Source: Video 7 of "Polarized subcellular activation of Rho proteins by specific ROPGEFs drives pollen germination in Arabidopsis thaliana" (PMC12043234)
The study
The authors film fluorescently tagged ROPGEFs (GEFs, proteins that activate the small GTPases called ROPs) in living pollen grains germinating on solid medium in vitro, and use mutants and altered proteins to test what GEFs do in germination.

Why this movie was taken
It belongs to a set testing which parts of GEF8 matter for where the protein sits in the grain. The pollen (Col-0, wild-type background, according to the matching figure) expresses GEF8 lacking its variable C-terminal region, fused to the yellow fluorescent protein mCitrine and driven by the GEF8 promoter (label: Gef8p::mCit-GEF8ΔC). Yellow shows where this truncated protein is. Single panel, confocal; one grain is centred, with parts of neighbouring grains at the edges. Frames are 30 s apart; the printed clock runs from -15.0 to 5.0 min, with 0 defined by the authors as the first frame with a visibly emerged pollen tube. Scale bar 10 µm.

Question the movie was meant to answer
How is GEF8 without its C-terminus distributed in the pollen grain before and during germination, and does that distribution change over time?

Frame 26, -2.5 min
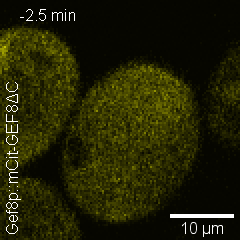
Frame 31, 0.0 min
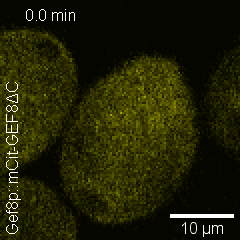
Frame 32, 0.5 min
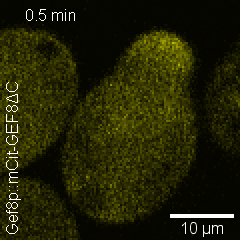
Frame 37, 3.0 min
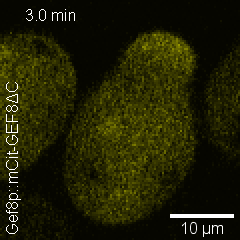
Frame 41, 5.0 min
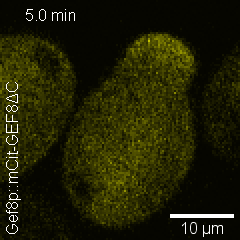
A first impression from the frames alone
GEF8ΔC stays concentrated at the tube apex through a growth pause, although it never formed a membrane domain before emergence. Seen: from 0.5 to 5.0 min the dome is about 1.6-2 times as bright as the grain body, with dimmer cytoplasm behind it, while the tip barely advances. No sharp cortical patch was seen in the 15 min before emergence. Inference: marking the site before germination and being retained at the tip afterwards may have different requirements, with the C-terminus needed mainly for the first. PRONE might bind ROPs or vesicles weakly, or soluble protein may fill a vesicle-rich apex that excludes large organelles. Persistence without elongation argues against simple carry-over by the forward surge.

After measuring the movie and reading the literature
Shortened GEF8 still brightens the new tube tip
In one filmed pollen grain, a GEF8 protein lacking its tail stays brighter in the tip of the newly emerged tube than in the grain body while growth pauses for 4.5 minutes, but a tail-only fragment and a non-polar relative also brighten young tubes, so no specific retention of the protein is shown.

First, what is missing. Specific retention of truncated GEF8 needs a free fluorophore in the same grains, FRAP, and a PRONE-dead version. None is in the movies opened, and the nearest control, the GEF8 tail alone, came out against it.

When an Arabidopsis grain germinates, GEF8 gathers as a membrane patch at the exit site, fades, and returns as the tube grows. Without its C-terminus the first patch is lost and the authors call the protein cytosolic. The first reader noticed that the truncated protein still brightens the young dome.

That is seen in 10 of 10 frames of one grain: dome/body 1.45-1.90, dome/neck 1.41-1.69, while the tip, after a 4.4 um jump, stands still for 4.5 min. The size depends on the region; an imitation of the authors' box gives only 1.04-1.39.

Two corrections. The exit pole already carries a diffuse excess before emergence, up to 1.6x, without a membrane patch. And the tip signal dips and recovers by about 10%. That recovery could be streaming or focus: a neighbouring grain fades from about 2 min.

Across movies, one grain each, 4 of 4 comparable constructs show some apical excess after emergence. Truncated GEF9 rises to 2.0x in a stalled bulge; full-length GEF8 reaches 2.3x while growing. But GEF12 reaches 1.56x before its movie dims and the tail alone gives 1.34x in noisy images, although the authors saw no polarisation of it in 15 grains. In the box metric the tail alone and truncated GEF8 are the same (1.16 and 1.19). My measures also fail to separate full-length from truncated GEF8 before emergence in these grains, so they cannot show that the two phases differ.

The dome signal is a plateau, not a membrane peak. The simplest reading is soluble protein filling an organelle-poor apex (about 65%, inference). Weak recruitment, or dimerisation with native GEF8, stays possible (15%).

The paper holds the data: Fig 3C shows the 5-min tips, and S6B plots 13 grains to +5 min, the mean lying between GEF12 and full-length GEF8, with a minority at 1.3-1.6 and others flat or falling. This grain is one of several outcomes, not a rule. The passages read do not comment on it. The nearest outside case is ARO1 build-up in the slow bulge, 21 of 27 tubes. What is left as new is a description in 2 of 2 truncated-GEF movies; the cause is untested.

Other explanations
1. Weak specific recruitment by PRONE/N-terminus to ROPs, vesicles or native GEF8 (Col-0 background). About 15%. For: both deltaC movies, 2 of 2, rise or recover without tip advance; S6B mean of deltaC lies above GEF12 after 0 (by eye). Against: no membrane peak; 2 of 2 controls share some excess; deltaC equals CTerm in the box metric. FRAP, PRONE-dead deltaC and deltaC in gef8 were not available.
2. Carry-over of the pre-existing polar haze by the surge. About 12%. For: pole 1.55-1.61x just before emergence, 1.9x in the first tube frame. Against: persists 4.5 min without growth, and GEF9deltaC rises late; but the 10% recovery here is small and may be focus or streaming. The reader's claim that persistence excludes carry-over is too strong without a diffusion measurement.
3. Focus, section depth or reference-region artefact. About 8%. For: single plane, ratio depends on region, neighbour fades from 2.0 min, GEF12 movie dims at frame 37. Against: dome exceeds the adjacent neck in 10 of 10 frames.

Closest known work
PMC12043234 (source, opened): same construct; plots the post-emergence rise in S6B without comment in the passages read. 
PMC4404733 (opened by passages), nearest outside paper: vesicle-associated ARO1-GFP builds up at the distal end of the bulge/dome during an initial growth lag in 21 of 27 tubes. Same: apical build-up in a slow young tube. Differs: ARO1, not a GEF; no free-GFP apex/body ratio in the passages read. 
PMC3871813 (opened by passages): C-terminally deleted RopGEF12, overexpressed, compromises tube polarity (citing Zhang and McCormick 2007, not opened). Differs: no germination imaging of deltaC in the passages read. 
PMC3095309 (abstract only), PMC7057574 and PMC11194304 (search openings only): apical vesicles, RopGEF families. 
Left as new: only the description that a C-terminus-deleted GEF stays bright in a stalled young dome, in 2 of 2 deltaC movies. Cause untested.

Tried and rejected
Off-centre axis in the first profile (1.04-1.43), replaced by an axis through the dome and regions. Watershed segmentation failed on GEF12 and CTerm movies. Box metric: normalised post-emergence means deltaC 1.19, GEF9deltaC 1.15, CTerm 1.16, GEF8 1.74, GEF12 1.06; so deltaC is not above CTerm. It did not recover the pre-emergence GEF8 patch (1.14) and the GEF12 box is unreliable (values 0.63-1.0, neighbour grain close by), so it is not used as proof of absence. RGeco1 rejected as soluble control. Widths for frames 31-33 in a check are mask errors. The bright basal spot at -15 to -9.5 min lies opposite the exit site and was set aside.

